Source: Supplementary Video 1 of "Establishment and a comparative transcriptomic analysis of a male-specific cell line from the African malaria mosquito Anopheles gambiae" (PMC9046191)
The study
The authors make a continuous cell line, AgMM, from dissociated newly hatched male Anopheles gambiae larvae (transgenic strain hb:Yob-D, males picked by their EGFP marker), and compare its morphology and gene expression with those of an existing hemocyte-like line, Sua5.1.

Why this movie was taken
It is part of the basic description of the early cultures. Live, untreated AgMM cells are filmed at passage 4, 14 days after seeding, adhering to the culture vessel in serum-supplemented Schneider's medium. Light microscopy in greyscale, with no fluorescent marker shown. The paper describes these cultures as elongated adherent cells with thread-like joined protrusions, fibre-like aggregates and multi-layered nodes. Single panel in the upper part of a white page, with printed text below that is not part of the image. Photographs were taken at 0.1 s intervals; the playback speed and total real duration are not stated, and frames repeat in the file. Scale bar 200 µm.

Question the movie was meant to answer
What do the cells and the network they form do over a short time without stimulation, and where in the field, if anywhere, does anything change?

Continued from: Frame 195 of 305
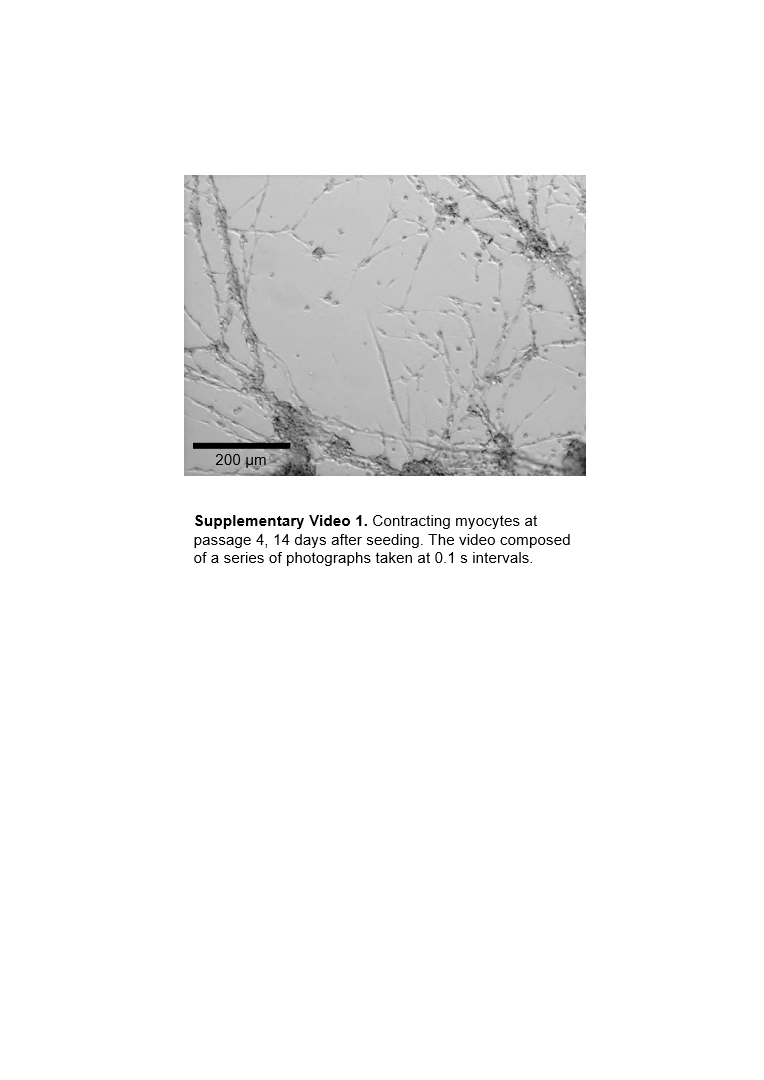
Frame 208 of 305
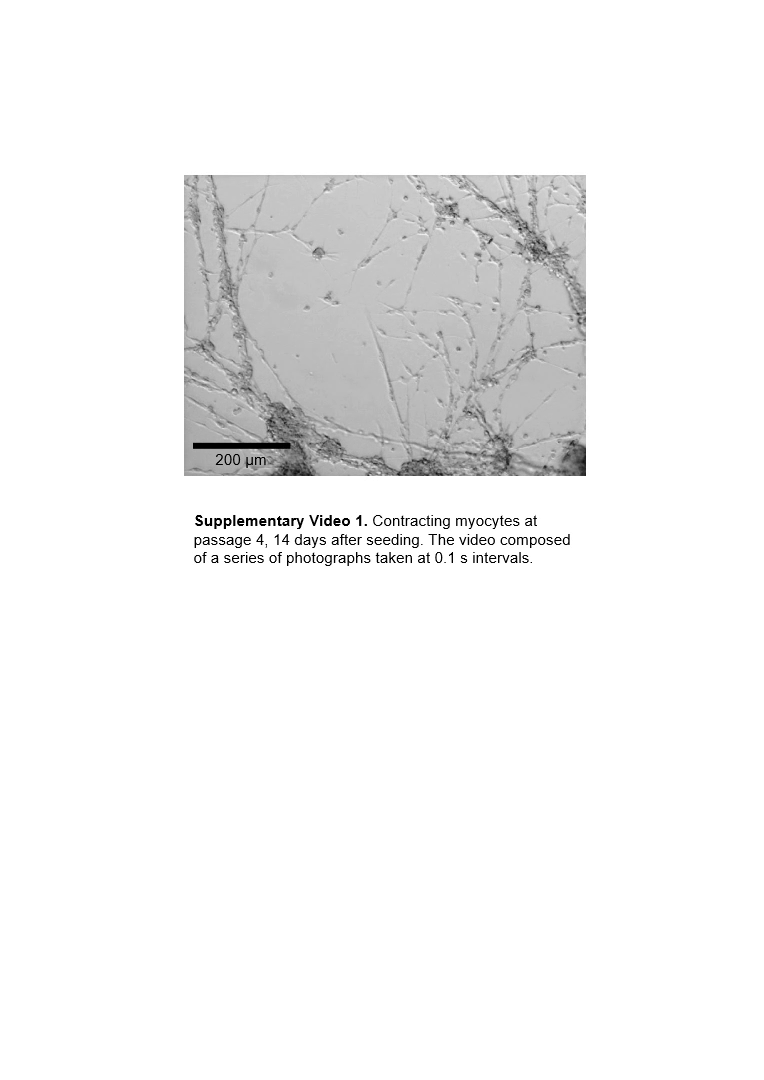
Contractile cells on the left have now ended their downward pull and drawn the network outward. The cable stays low and the thin strand bowed through the first step, although the branch point and lower-left node already move 6 µm outward. In the next step the branch point shifts a further 20 µm away from the clearing, about 27 µm in all, and the lower-left node reaches about 14 µm. The upper cable moves about 16 µm the same way, looks denser, and shortens by up to 10 µm relative to the cable below. That hints at active actomyosin shortening there, on top of elastic recoil after calcium clearance, though cells bunching as tension is redistributed would look similar.

The thin strand bordering the clearing goes from bowed to straight in the same step, so its anchors have separated again; this supports a passive strand that reports the balance of pulls around it.

On the right, the branched junction sinks by about 9 µm in the first step and then rises slightly, probably finishing its relaxation from the last twitch. The upper-right node makes no clear twitch, and isolated cells in the clearing stay put.

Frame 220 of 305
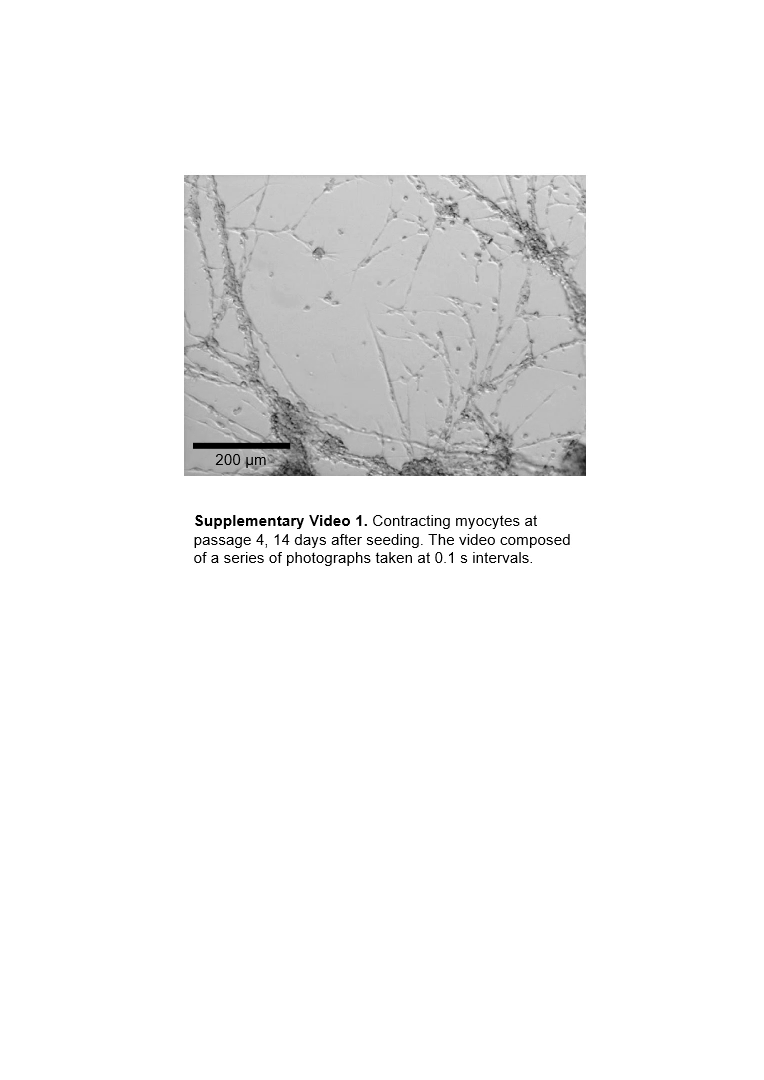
Contractile cells in the lower right have probably shortened, pulling the branched junction downward. The junction and the cells on the strand below it sink by about 12-14 µm in two steps, while the cell mass beneath hardly moves and its attached processes straighten. The junction ends about 10 µm below its level at the start of the movie, and its distance to the mass is shorter than it was then. That favours active actomyosin shortening in this strand over simple relaxation of the strand above, though loss of tension above probably helps.

On the left, the branch point and lower-left node return about 8 µm toward the clearing, mostly in the first step. The lower cable moves more, about 14 µm inward and 16 µm up, so the cable below it lengthens while the part above shortens. Myocytes in the upper cable are probably pulling, with release of the outward pull contributing. The thin strand bordering the clearing stays fairly straight.

The upper-right node rises by only about 4 µm. Left and lower-right cells again move over the same steps, which leaves room for intermittent coupling by force or excitation, though chance overlap remains possible. Isolated cells in the clearing stay put, so this is not whole-field drift.

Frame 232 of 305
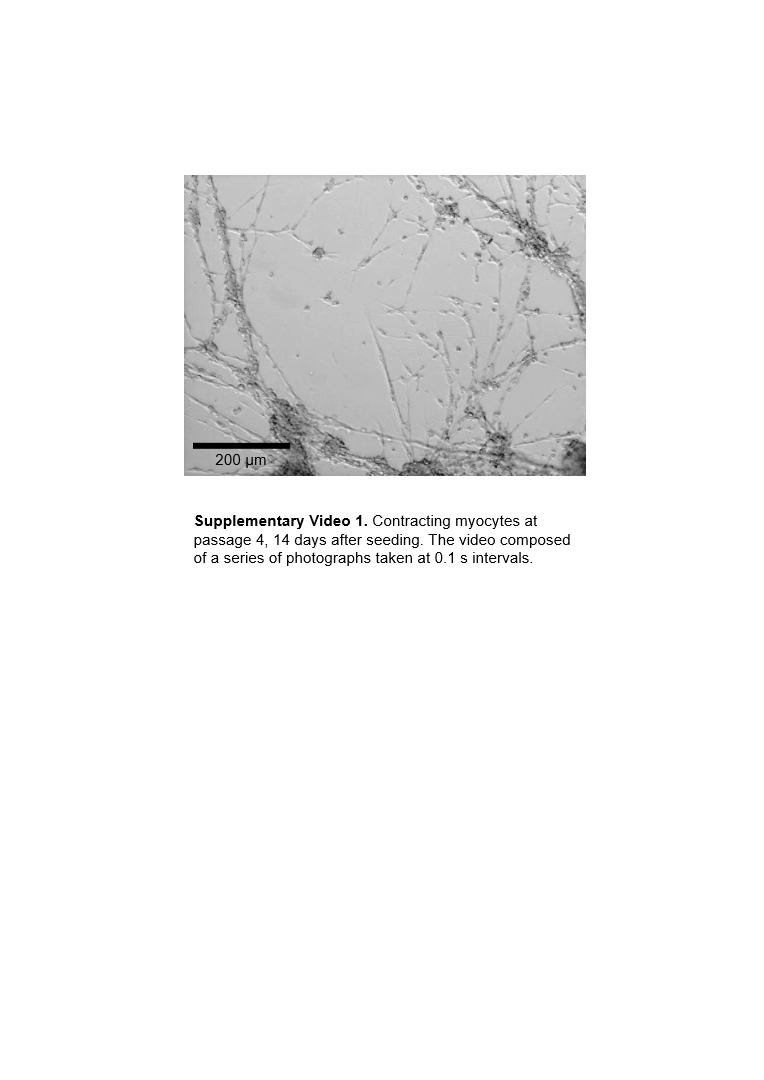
Contractile cells in the lower right have probably relaxed. The branched junction rises by about 8 µm and moves outward by about 4 µm, mostly in the second half, while the mass beneath moves only 2-4 µm, so the strand between them lengthens and its attached processes look less taut. Lengthening from one end fits myosin release as calcium is cleared, with the outer strands drawing the junction back, though a weak pull from above could contribute.

The upper-right node stays within about 3 µm, but the outer cable beyond it straightens away from the clearing by roughly 10-15 µm. That part of the cable can evidently move on its own, as tension changes between the node and cells farther out.

The left cable and its branch point drop by 6-10 µm, mainly in the first step, and the lower-left node stays close to its earlier position. That is too little to count as a clear new twitch. The two sides do not recover together, again favouring loose coupling or chance overlap over a rigid link. Cells in the clearing hold still.

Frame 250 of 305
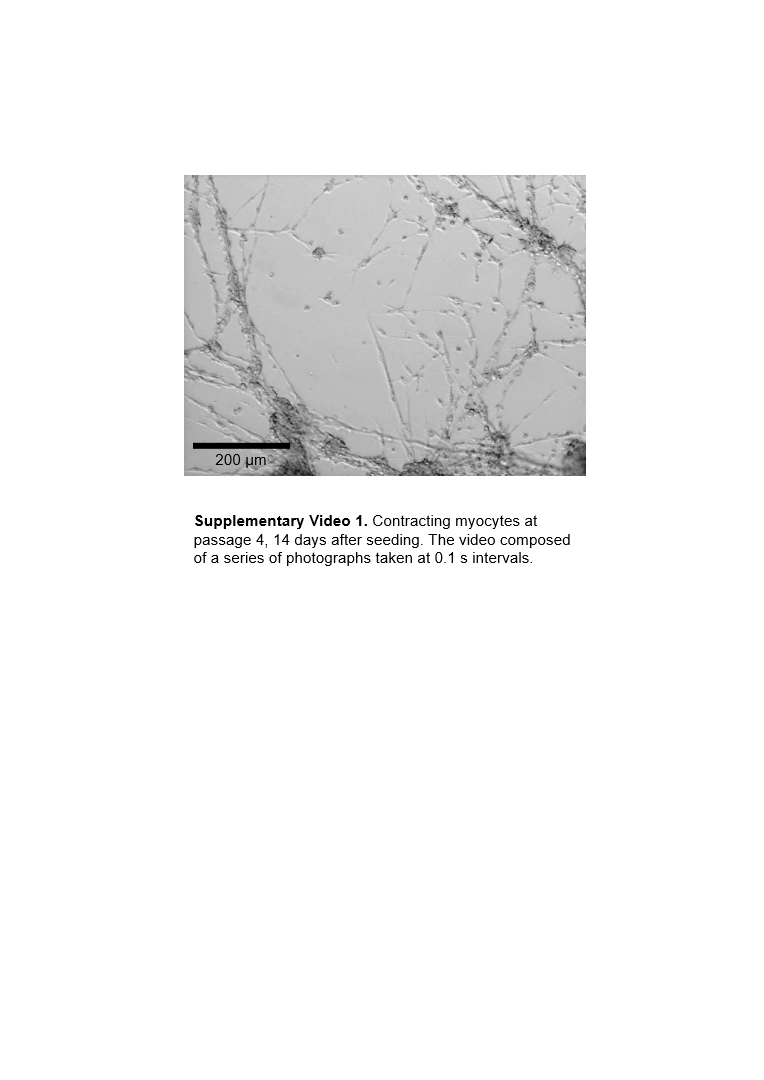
Contractile cells on the right have made their strongest twitch so far and have already half relaxed. The branched junction and the strand above it rise by about 20 µm at frame 238, while the upper-right node stays still, and reach 30-40 µm above their earlier level at 244. The node joins only in that second step, jumping about 16 µm up and gathering into denser clumps. By frame 250 the junction has fallen back by about 16 µm and the node by about 8-12 µm. The strand again leads and the node follows by one photograph, nominally 0.1 s, so myocytes in the strand below the node probably start this beat. A passive strand pulled by the node could not move first.

The strand to the lower-right mass stretches as the junction rises, yet the mass moves only 2-4 µm, so it is well anchored. At the end the outer cable beyond the node also moves away from the clearing.

On the left, the cable shifts about 8 µm toward the clearing and the lower-left node barely moves, so this pull remains mainly regional. Isolated cells in the clearing hold position.

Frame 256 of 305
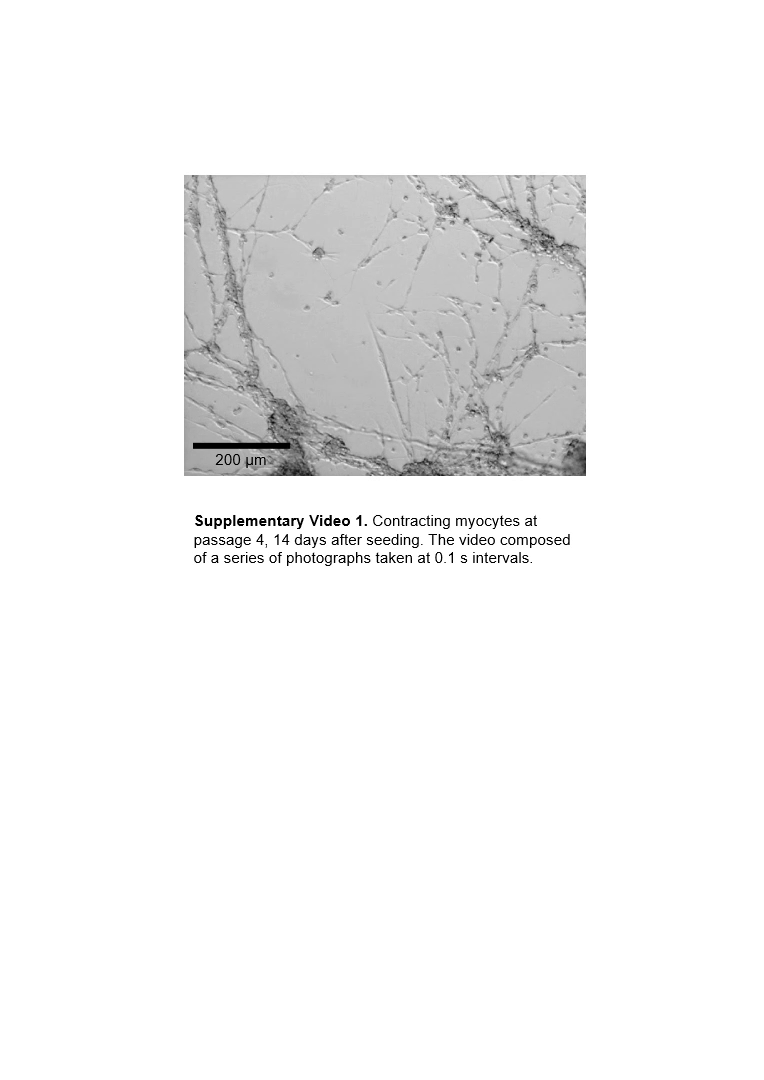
Contractile cells on the left have probably begun to shorten again, while those on the right go on relaxing slowly. On the left, the lower cable moves about 10 µm down and away from the clearing, the lower-left node looks denser and shifts about 5 µm the same way, and the thin strand bordering the clearing goes from nearly straight to bowed. This resembles the earlier downward twitches, so the same myocytes may be pulling again, with the thin strand buckling passively as its anchors approach. The branch point hardly moves, which places the pull mainly between it and the node.

On the right, the branched junction and the strands beside it sink by only about 4 µm and the upper-right node stays put. Its outer cable, however, is drawn farther away from the clearing, by roughly 10-20 µm, and cells beside the node spread along it. Myocytes beyond the node may be pulling outward, or the cable may be straightening as the node lets go. Shortening on the left during slow relaxation on the right again argues against a single network-wide beat. Isolated cells hold still.

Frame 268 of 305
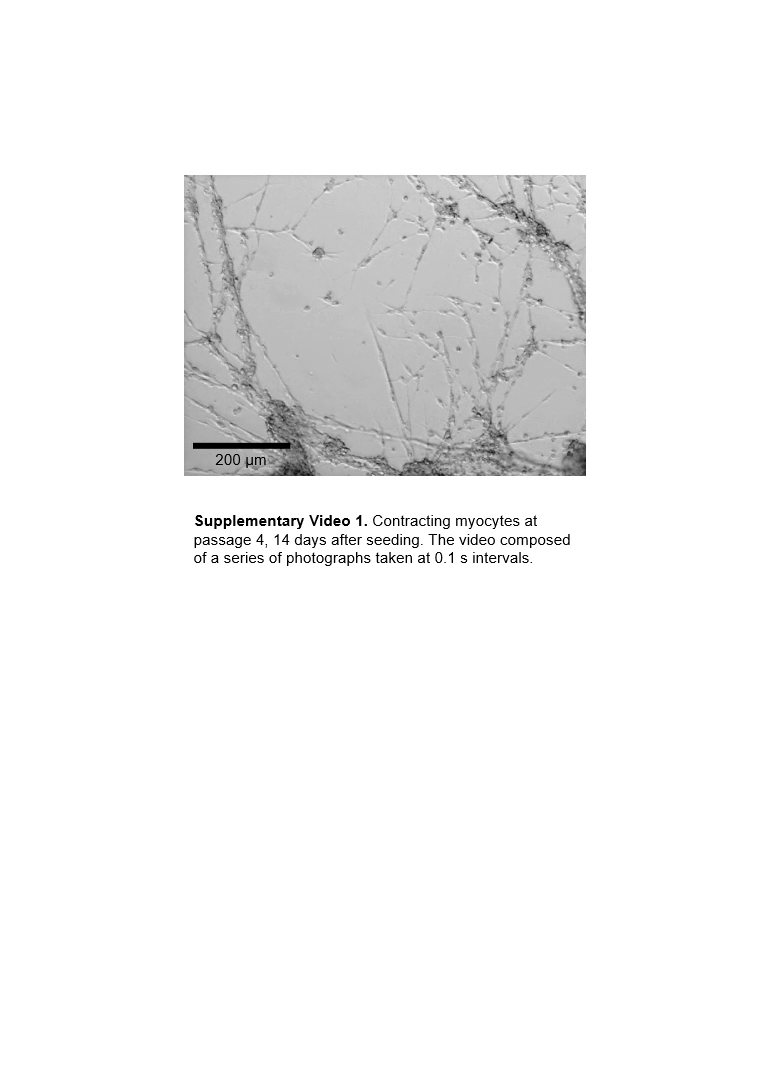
Contractile cells on the right have twitched again, now at two sites in succession. At frame 262 the strand in the lower right shortens: its upper cell cluster moves about 14 µm toward the mass at its base, which stays nearly still, and the branched junction sinks by about 6 µm. At frame 268 the upper-right node jumps about 18 µm up and becomes denser, and the junction and the strand above it rise by 13-19 µm. In the same step the outer cable, which had been drawn outward, snaps back toward the clearing by roughly 30 µm. Node and strand move together this time, while the lower strand keeps much of its shortening, so the lower strand and the upper cable are probably driven by different myocytes.

On the left, the downward pull grows until frame 262, when the thin strand bordering the clearing is strongly bowed. The branch point and lower cable then rise by 15-17 µm and the strand straightens in a single step, while the lower-left node stays nearly put. This fits release of the downward pull, a new upward pull, or both. The left lets go in the same step as the right-hand jump, which allows loose coupling without proving it. Isolated cells in the clearing stay put.

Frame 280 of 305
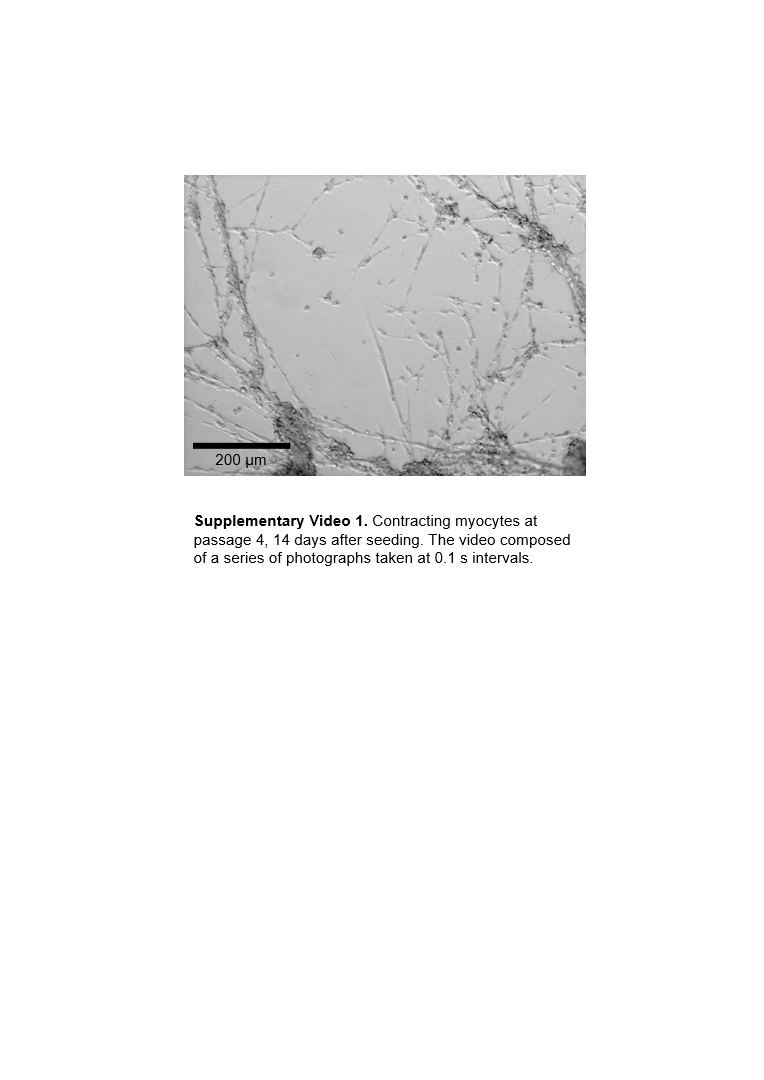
Contractile cells on the right have relaxed first, and those on the left have then moved inward. In the first half of the interval the upper-right node settles by about 10 µm and its cells spread along the cable, while the branched junction sinks by about 9 µm and the strand above it by 13 µm. Node and junction let go together, as they rose together, which fits calcium clearance in one coupled group followed by elastic recoil. In the second half the node holds still and the junction edges up by about 4 µm. The upper cluster of the lower-right strand moves 6-8 µm back from its pulled position, and the mass at its base moves only about 2 µm.

On the left, little changes until the second half, when the branch point, lower cable and lower-left node shift about 12 µm toward the clearing in one step. The thin strand bordering the clearing stays fairly straight. This carries them sideways close to their layout at the start of the movie, so it is probably release of an outward pull, though a new inward twitch could look similar. The movement follows right-hand relaxation, not contraction, which argues against a fixed shared beat. Isolated cells hold position.

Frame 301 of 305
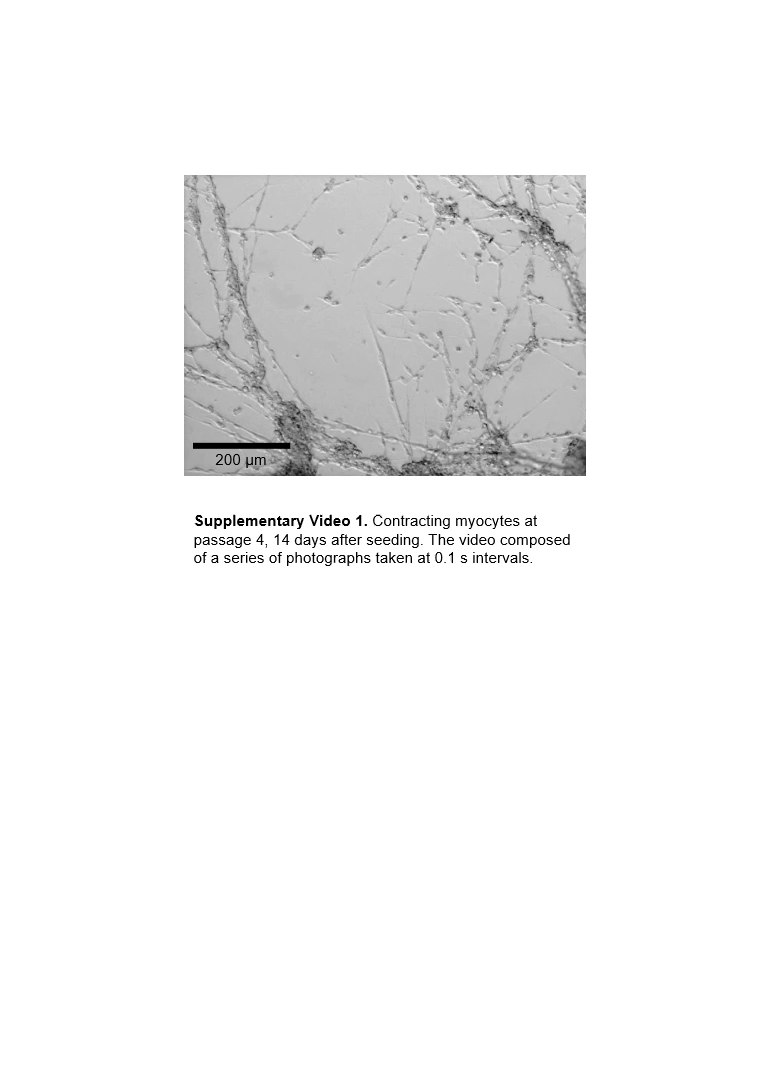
Contractile cells on the right have twitched twice, while those on the left stay close to rest. At frame 286 the upper-right node, the strand below it and the branched junction all rise by 11-15 µm and the node gathers into dense clumps. By 292 they have fallen back, and by 298 they have risen again by a similar or slightly larger amount and remain raised. Two beats within about three photographs, nominally 0.3 s, are closer together than earlier right-hand beats, so calcium must be cleared and raised again quickly if each jump is a separate twitch. Node and junction now move in the same step, unlike the earlier beats in which the strand led. The upper part of the lower-right strand rises with them and stretches, while the mass at its base stays within about 2 µm.

On the left, the branch point, cable and lower-left node move by about 6 µm or less, lie sideways within a few micrometres of their starting positions, and leave the thin strand bordering the clearing straight. Isolated cells stay put. Across the movie, pulls recur without stimulation and vary in site, direction and timing, which suggests several loosely coupled groups of spontaneously active myocytes, though neither calcium nor membrane voltage was measured.

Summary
Mosquito larval cells form a tethered network in which elongated cells and processes link multilayered nodes around a clearing. Contractile cells, which the authors call myocytes, repeatedly pull this network without any stimulus. The file holds about 50 distinct photographs, each repeated for about six frames, and its last frame shows the first photograph again. If the stated 0.1 s spacing holds throughout, it covers about 5 s.

On the right, the upper-right node and the junction below it twitch near frames 20-26, 80-86, 123-129, 238-244, 268, 286 and 298, with recoil between. At 189 the junction twitches without the node. The lower-right strand shortens by 220 and at 262. On the left, the cable is pulled down and the thin strand bows near 14, 68, 86, 141 (weakly), 189-201 and 262. Outward jumps of about 15-20 µm occur at 62, 171 and 208. The left ends near its starting layout, while the right ends contracted.

Fast, reversible movement fits actomyosin twitches, probably started by calcium and reversed by its clearance plus elastic recoil. Neither calcium nor voltage was measured.

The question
The movie answers most of it. It clearly shows spontaneous, reversible movement on both sides, with node and cable displacements of about 10-30 µm, often complete between two photographs. Change is concentrated in the left cable and lower-left node, the upper-right node and its outer cable, and the junction and strands below it. Isolated cells in the clearing move by no more than about 1 µm, which excludes whole-field drift. The network keeps its overall connections, with no lasting rearrangement evident.

It does not show which cells contract, which are dragged, or whether excitation spreads. Right-hand beats recur irregularly, roughly every 0.2-1 s if the 0.1 s spacing holds. Cultured moth muscle also contracts irregularly, over hundreds of milliseconds (PMC3280324).

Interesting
First, in three right-hand beats (80, 123, 238) the strand and junction rise one photograph before the node jumps. In the first beat the node leads, and in the last three they move together. The strand therefore probably holds its own myocytes and more than one site can start a beat. I am moderately confident. Calcium imaging, followed by muscle-myosin staining of the same field, would test it.

Second, left and right sometimes move together (123-129, 189, 268), but across the whole movie the steps of the left branch point and right junction show no clear correlation. Coincidence may be enough, though the record is short and weak coupling could be missed. Longer timed recordings would settle this, cutting a connecting cable would test for a mechanical link, and innexin blockers would help separate electrical coupling.

Third, the thin left strand bows whenever the cable above it drops toward the lower-left node, and straightens within a few photographs. It probably reports anchor spacing passively; I am fairly confident. Outward and inward cable shifts are harder to assign, because the resting layout is unknown and release of one pull looks like the start of an opposing one. Focal-adhesion staining, z-stacks and laser cutting would help.

